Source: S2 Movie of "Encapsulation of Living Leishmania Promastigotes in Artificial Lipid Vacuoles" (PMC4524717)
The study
The authors enclose Leishmania amazonensis promastigotes, the flagellated form grown in culture, in giant liposomes made by an inverted emulsion method. The liposomes are meant as models of the parasitophorous vacuole, the compartment the parasite occupies in a macrophage. They vary the pH and temperature and check the parasites over time.

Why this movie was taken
It is one of the observations of enclosed parasites under acidic conditions. One liposome containing two parasites in RPMI-dextran medium at pH 5.5 is filmed after 48 h at 24°C; the liposomes are kept in glucose solution. It is a single greyscale panel of transmitted light (the paper used bright field or phase contrast on an inverted microscope with a CCD camera), with no fluorescent marker. The large circle is the liposome. The paper describes its movies as real time; the frame interval and the magnification of this one are not given, and there is no scale bar or clock.

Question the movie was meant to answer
What is the state of the parasites inside the liposome after this time at acidic pH, judged by whether their bodies or flagella move?

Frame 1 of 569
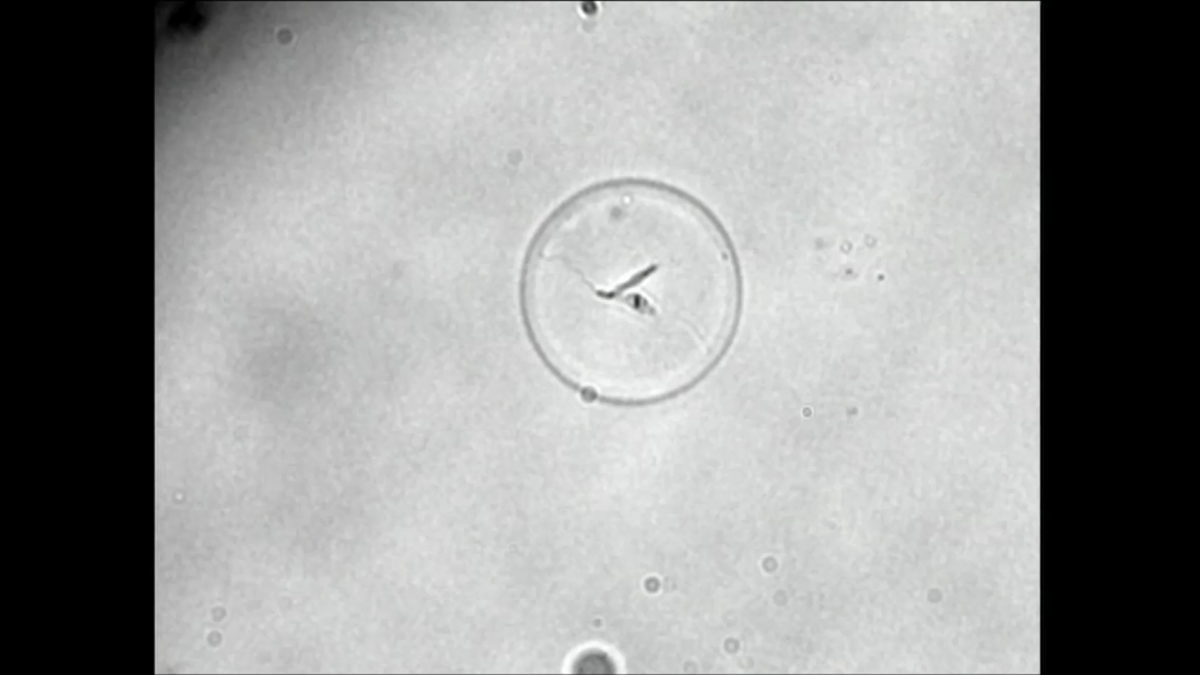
Two Leishmania amazonensis promastigotes share a closed lipid vesicle that stands in for the macrophage's parasitophorous vacuole. It reproduces enclosure and acidity, but lacks the host's proton pumps, proteases and nutrient traffic, so the parasites depend on the enclosed medium. A living promastigote swims flagellum first: dynein motors bend a 9+2 axoneme, stiffened by the paraflagellar rod, and in trypanosomatids the waves usually run from tip to base, pulling the cell along. Beating needs ATP and a near-neutral cytosol, which Leishmania is known to defend in acid by pumping protons out. Movement after 48 h at pH 5.5 would therefore show that these functions persist. In other work, acid combined with a warmer temperature drives conversion to the short-flagellum amastigote; here the temperature stays at 24°C.

The vesicle is intact and round. Both parasites still look like promastigotes: one has a slender body, kinked near one end, with a long wavy flagellum reaching almost to the membrane; the other is shorter and broader, with dense internal material I cannot identify, and a faint filament on the opposite side is probably its flagellum. The bodies lie close together, perhaps touching. A single frame cannot show whether either flagellum beats.

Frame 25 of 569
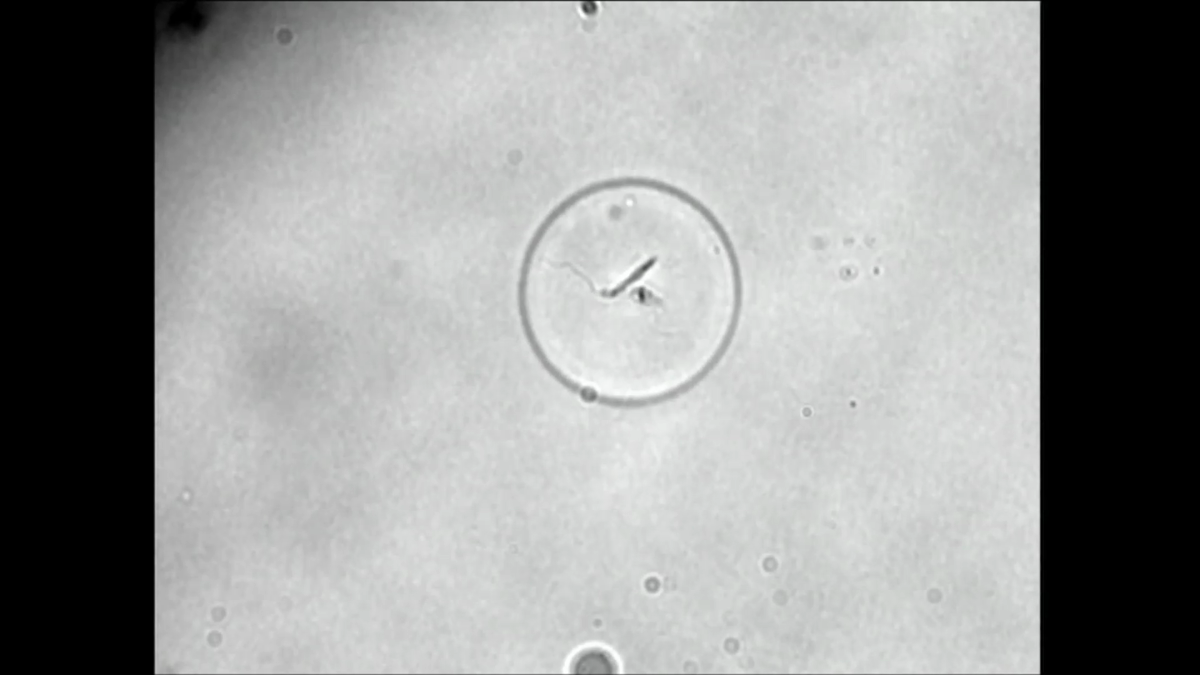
Both parasites probably still have working flagella after 48 h of acid, and the slender cell's beats regularly, though neither swims anywhere. Bends arise near its tip and pass toward the body about once every six frames, shrinking by roughly half on the way. This matches the tip-to-base beat that Leishmania uses for forward swimming (PMC7595685), although a beat faster than the sampling could mimic both this rate and this direction. The broader cell's filament changes curvature and reach, first extending almost to the membrane and later lying closer to the body, while that body barely moves at first. This supports its being a flagellum, since an axoneme with its paraflagellar rod should be too stiff for thermal motion to bend this much. A focal shift in the last few frames, seen as a thicker membrane outline, may account for some of its fading.

The slender body pivots by roughly ten degrees about its kinked, flagellated end. At this scale viscosity stops motion as soon as force stops, so a beat that is slow, small or opposed by drag could rock a cell without carrying it forward; passive rotation could contribute. A gap now separates the bodies, arguing against firm adhesion.

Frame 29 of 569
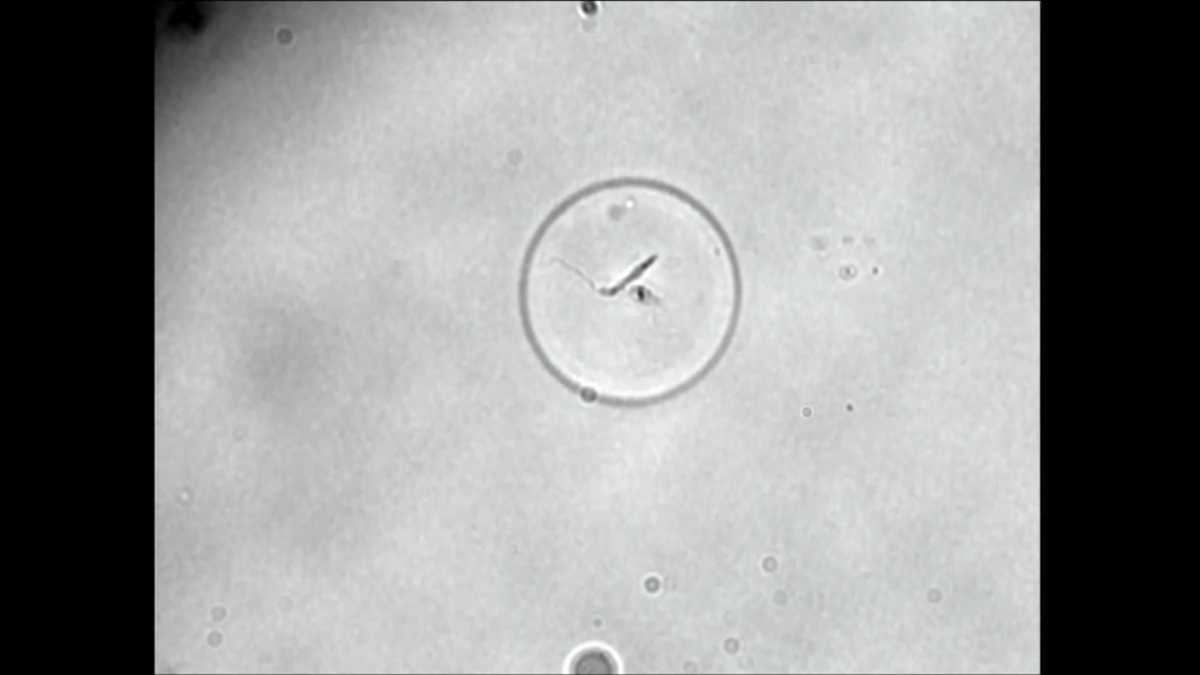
The slender parasite's flagellum keeps changing shape, which strengthens the case that its axonemal dyneins still have ATP after 48 h of acid. The two marked bends persist briefly, then flatten into a nearly straight shaft with a shallow curve near the tip, while the body keeps almost the same angle. Passive rotation of the whole cell therefore cannot easily explain this change, and it fits one part of the beat already under way. The visible tip also draws back from the membrane, probably because the distal end tilts out of focus, since a flagellum would not shorten over so few frames.

This interval covers less than one beat, so it does not test the rhythm or the wave direction by itself. Both bodies shift only slightly, perhaps through fluid moved by the flagellum, so there is still little propulsion. The broader cell's filament stays too faint to tell whether it is beating.

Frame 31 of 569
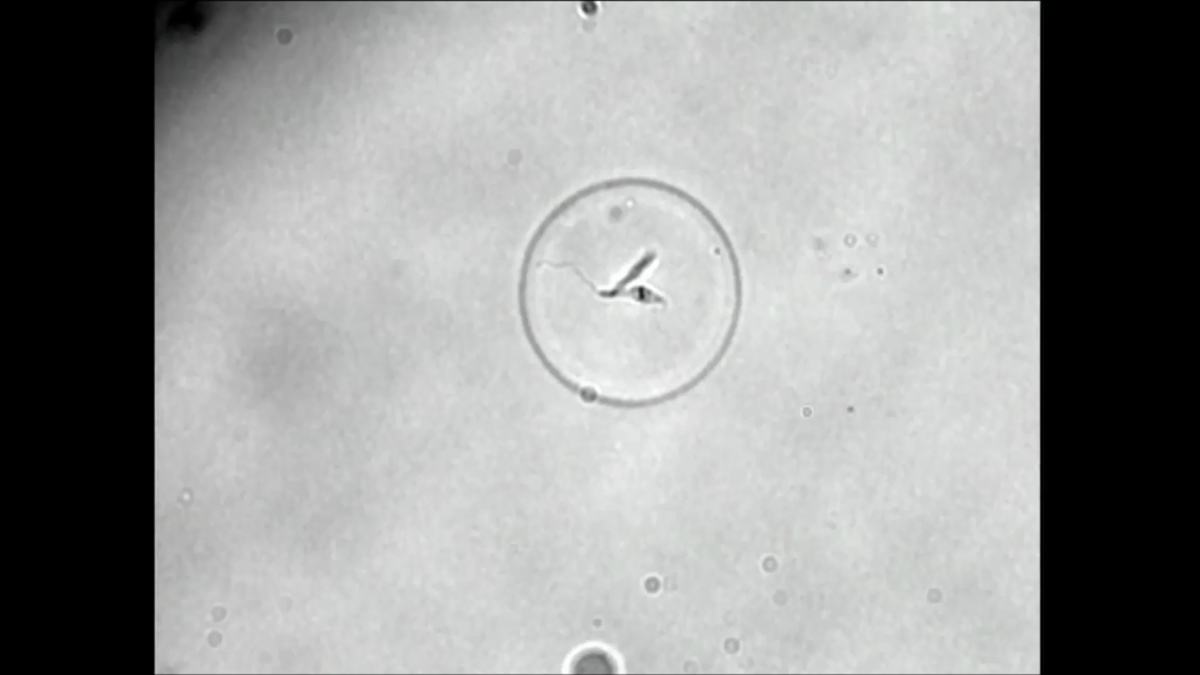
The slender parasite's flagellum continues its beat: the shallow curve near the tip sharpens and shifts part-way toward the cell body, as expected of the tip-to-base wave seen since the start. Tilt could mimic part of so short a shift. The distal shaft is visible almost to the membrane again, supporting the idea that it had left focus rather than shortened.

The slender body hardly turns, by no more than about six degrees. Its rear thickens as the focus moves, so even this small change may be optical, and the stroke is not yet visibly driving the body.

With the focus changed, the broader parasite appears as a spindle with a tapered end reaching toward its neighbour's kink. The gap I used against adhesion may therefore have been only a focal effect, so contact is possible again.

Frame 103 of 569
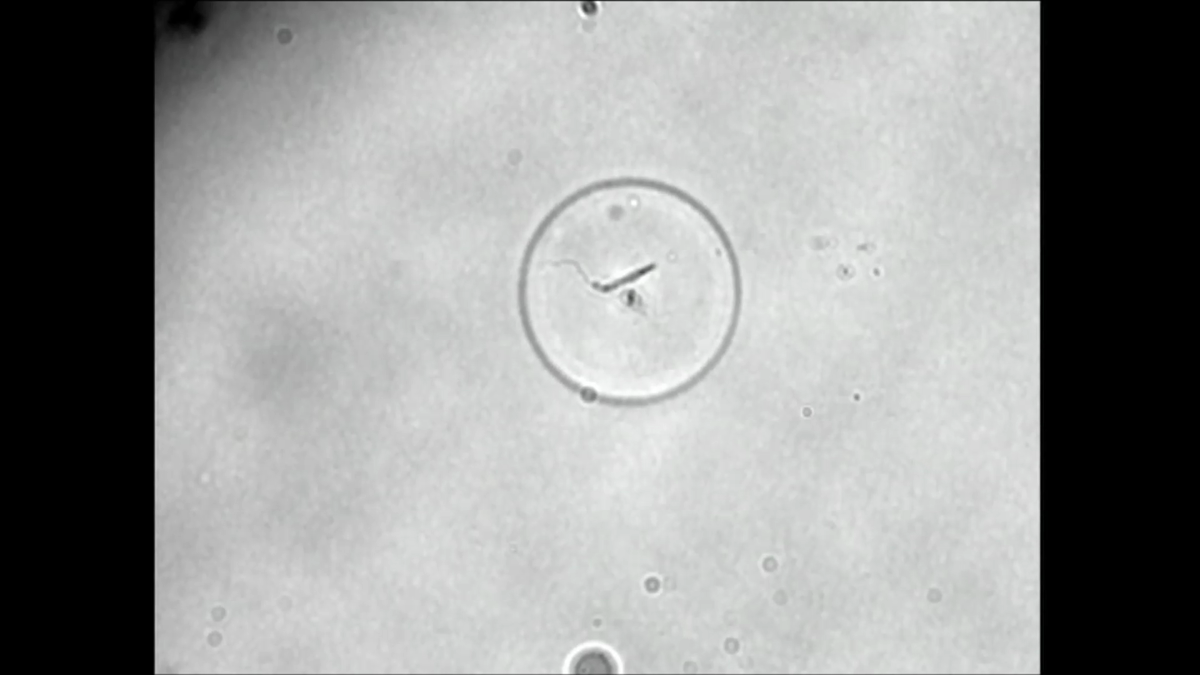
Both parasites are turning together while both flagella keep working. In the slender cell, bends continue to travel from the tip toward the body, now less evenly timed, taking the flagellum through an arch, several short waves and a deep S-curve; this repeated motion needs active dynein. The slender body turns by roughly fifteen to twenty degrees, mostly late in the interval. Its flagellated tip turns with it and the kink angle is kept, so the bend is probably held by the stiff subpellicular microtubules.

The broader parasite turns the same way by a similar or larger angle. Its faint flagellum first bends sharply away from the body tip; its distal part then swings by about thirty degrees around the vesicle and comes back before the interval ends. It is therefore a long promastigote flagellum making slow, wide bends, and it points away from its neighbour. Two flagella that each pull their own cell forward would here pull in opposite directions, which could turn a touching pair without moving it far, but shared flow or passive rotation could contribute. The bodies finally look separate as the broader cell fades, probably tilting out of focus, so adhesion remains unproven.

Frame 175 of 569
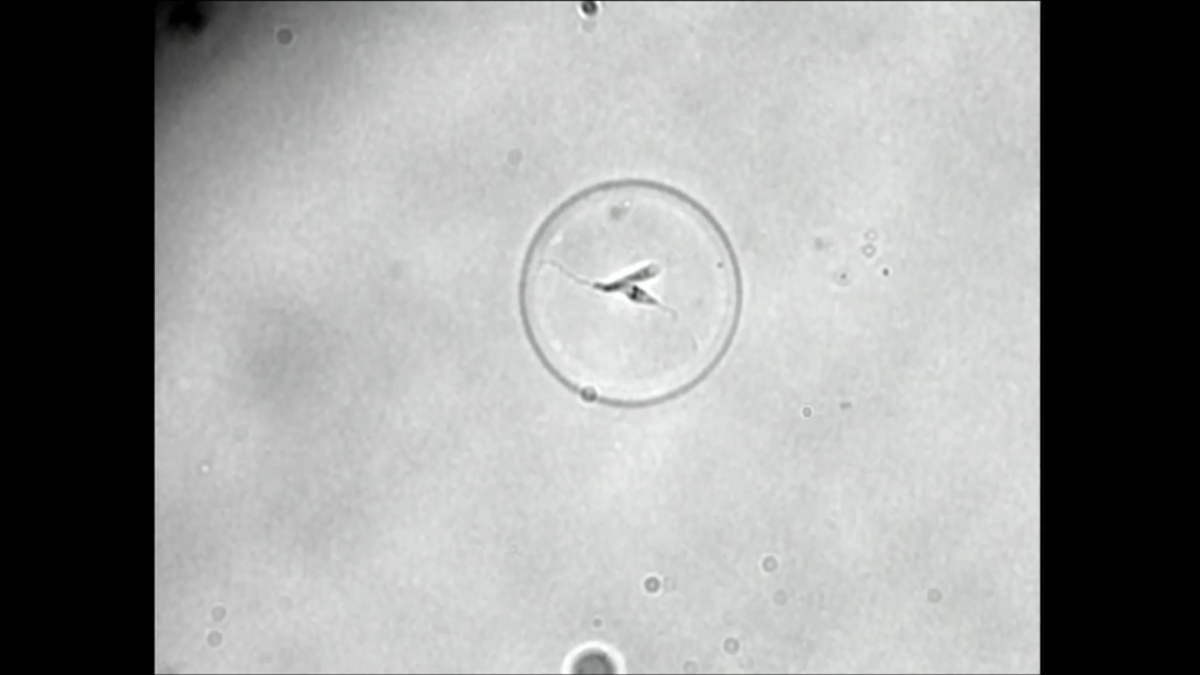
The broader parasite now gives its clearest sign of a working flagellum, so both cells probably keep axonemal dynein active after 48 h in acid. Once the focus changes part-way through, its body reappears as a complete spindle. Its flagellum goes from a faint, long, gently curved filament to a sharp bend near the base, and this bend slides outward over about ten frames before a new hook forms near the body. Base-to-tip bending is the mode Leishmania uses to reorient (PMC7595685), though tilt could contribute. A short segment beyond the hook, near the membrane, is probably its distal part dipping in and out of focus.

The slender parasite's flagellum keeps sending bends from tip to body, again about every six frames where it is clear. Its body ends only slightly turned, while the broader cell swings by perhaps ten degrees. The two therefore do not move as one rigid unit.

The broader cell's rear again appears to meet its neighbour's front half; the earlier separation was probably focal. Late-dividing daughters usually remain joined rear to rear, so this looks more like contact than division, though overlap in depth is possible.

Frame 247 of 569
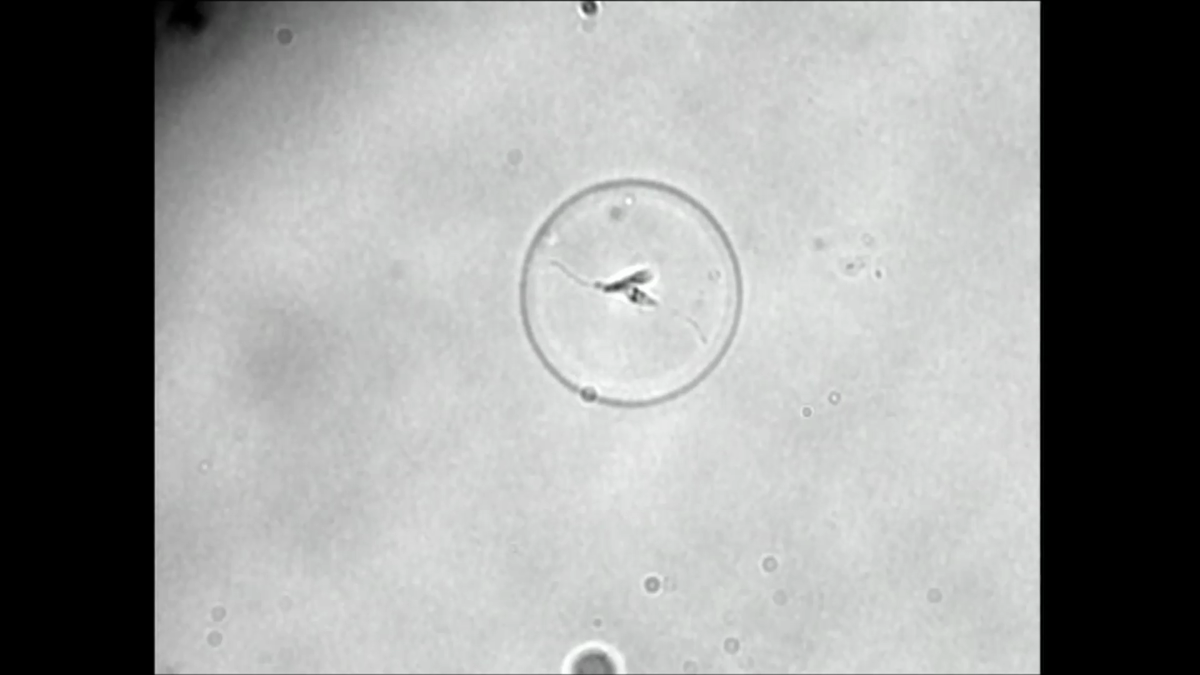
Both parasites keep bending their flagella, but in opposite senses. The slender cell's still sends bends from tip to body roughly every six frames, its tip hooking and straightening in turn, so its dyneins clearly still have ATP. In the broader cell the hook near the base slides outward, and within about ten frames the flagellum opens into a long distal arc close to the membrane. This is a base-to-tip bend, and its length is consistent with a promastigote that has not shortened its flagellum toward the amastigote form. The proximal part then drops out of view, probably by tilt.

As this bend runs outward, the slender cell's rear swings quickly toward its neighbour by nearly twenty degrees, then mostly returns more slowly. In other work each base-to-tip beat turned a cell by about thirty degrees (PMC5110981), so the broader cell's stroke may have pushed the pair, though the timing alone does not prove it. The slightly shorter body outline suggests that the slender cell also tilts in depth.

The broader cell's rear stays beside the same part of its neighbour throughout, making contact more likely, though not proving adhesion. Neither cell travels.

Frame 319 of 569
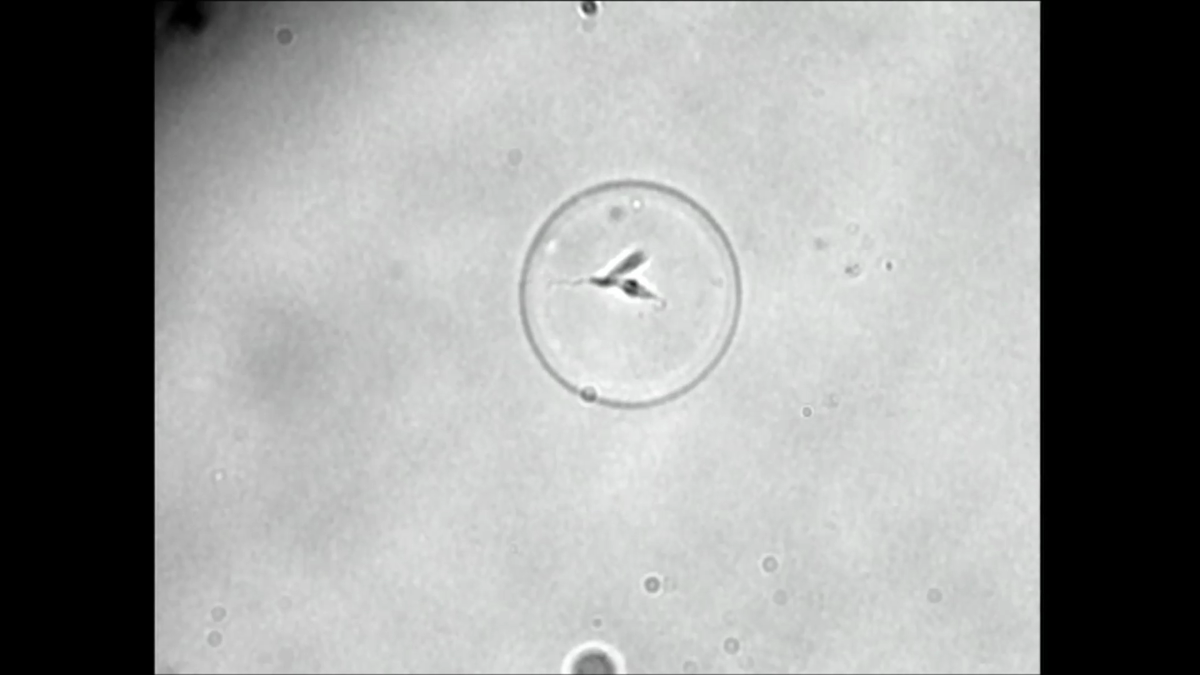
Both parasites are still bending their flagella, and the broader cell now confirms that its flagellum is long. For a moment the whole shaft can be traced from the body tip, around a bend and out to the distal part near the membrane, so the separate arc seen earlier almost certainly belonged to it. The distal part then fades, leaving a small hook beside the body. Since its shape also changes, active bending as well as tilt out of focus is likely.

The slender parasite's flagellum continues to pass bends from tip to body, less regularly than before, appearing as waves, a straighter shaft and an arch, and ending in low ripples. Its rear swings about fifteen to twenty degrees away from its neighbour in the first half, then holds. The front part does not turn with it, so the body looks more sharply bent. My claim of a fixed kink therefore needs softening: the microtubule-supported body may flex, or a rigid bent cell may have rolled to show its angle.

The broader cell's rear remains at this bend, so contact there could help anchor the pair, which still makes almost no headway.

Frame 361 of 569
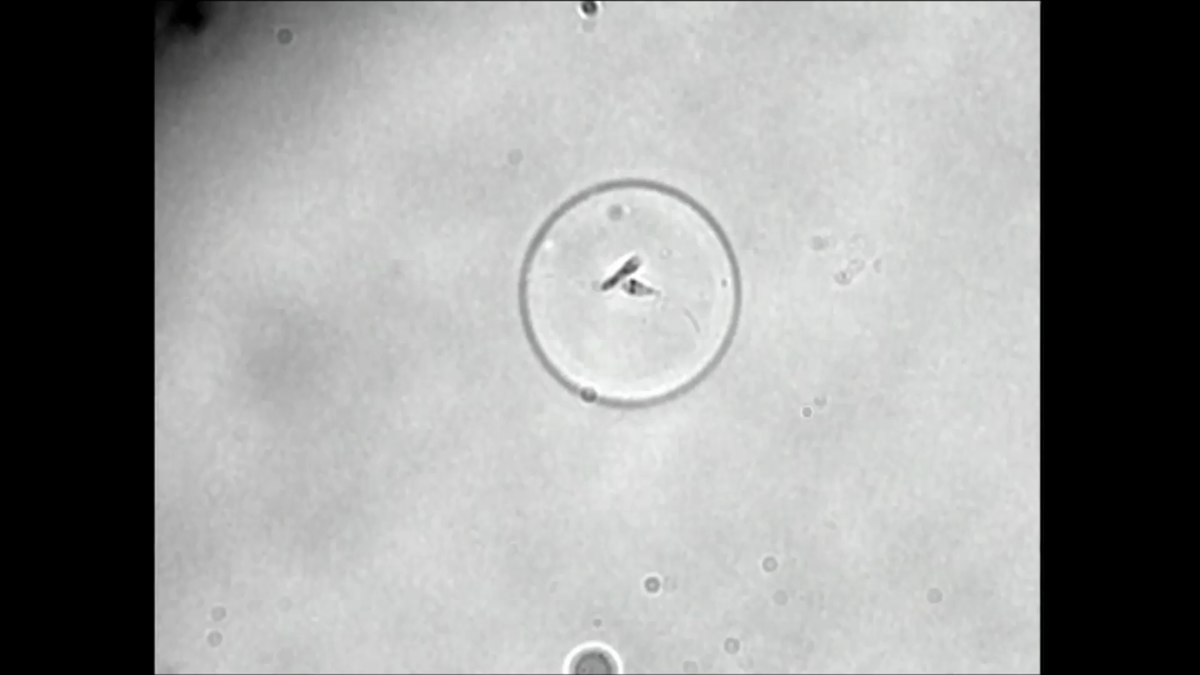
The broader parasite's flagellum makes its clearest outward stroke so far. The tight hook beside its body opens, and the bend, marked by a dark spot where the shaft probably runs along the line of sight, slides toward the tip over about fifteen frames, while focus is steady. The flagellum ends as a long arc traceable from body tip to near the membrane. This base-to-tip bend fits Leishmania's reorienting beat and again shows promastigote length. The distal arc stays visible while the middle fades as the focus moves near the end.

The slender parasite's body comes to look straighter. Its front opens by perhaps ten to fifteen degrees while focus is steady, so the stiff pellicle may flex or the cell may roll. At the end the flagellated tip turns into a pale blur in the same place, so the final straight rod is mostly the rear half left in focus, and I do not read it as a loss of the bend. Its flagellum also fades with the focus.

The broader body turns by perhaps ten degrees, and a gap now separates its rear from its neighbour, but this too appears with the focal change and says little about adhesion. Neither cell travels.

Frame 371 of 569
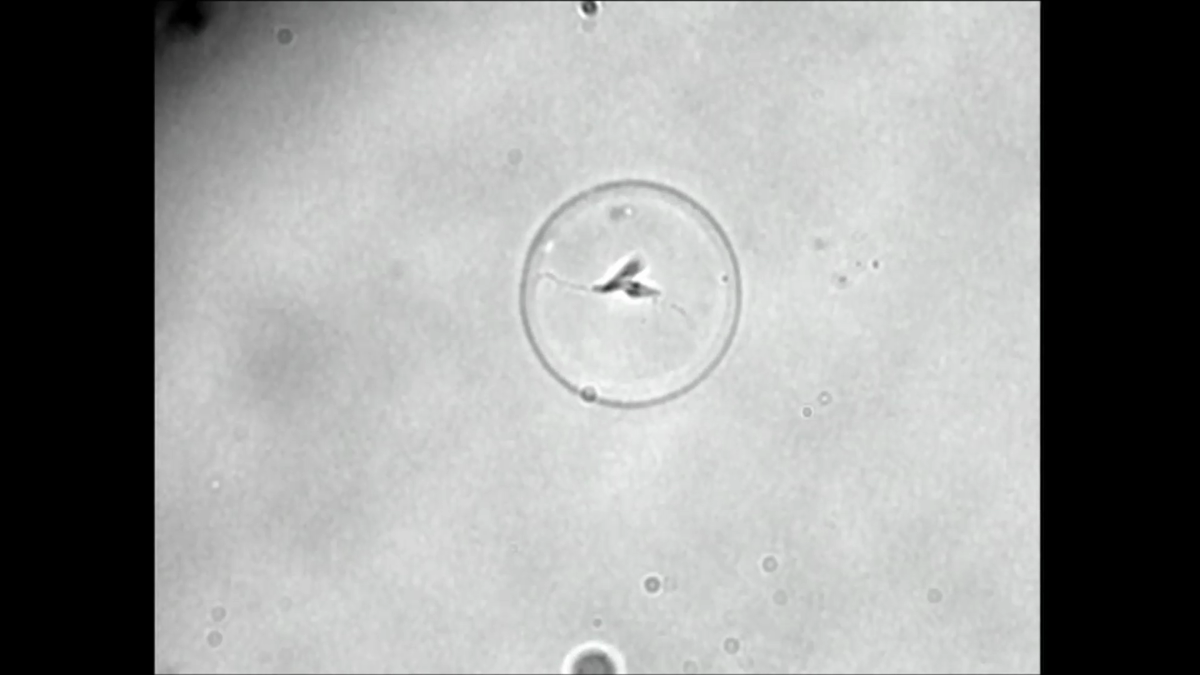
The slender parasite still has its bent front end and full-length flagellum, so its straight outline a moment ago was mostly a focal effect. As focus shifts, its tapered front sharpens again at an angle to the rear, which blurs in turn, so the cell probably lies tilted in depth. Its flagellum becomes visible progressively from the base almost to the membrane, far too fast for growth, and ends in a marked distal bend.

The broader parasite's distal flagellum is probably still bending: its visible arc first lengthens and curves, then shows as a shorter segment nearer the body, though refocusing could account for part of this. Its rear again meets or overlaps its neighbour, so the recent gap no longer counts against contact. Neither body travels. The interval therefore confirms promastigote form in both cells more than it adds new evidence of motility.

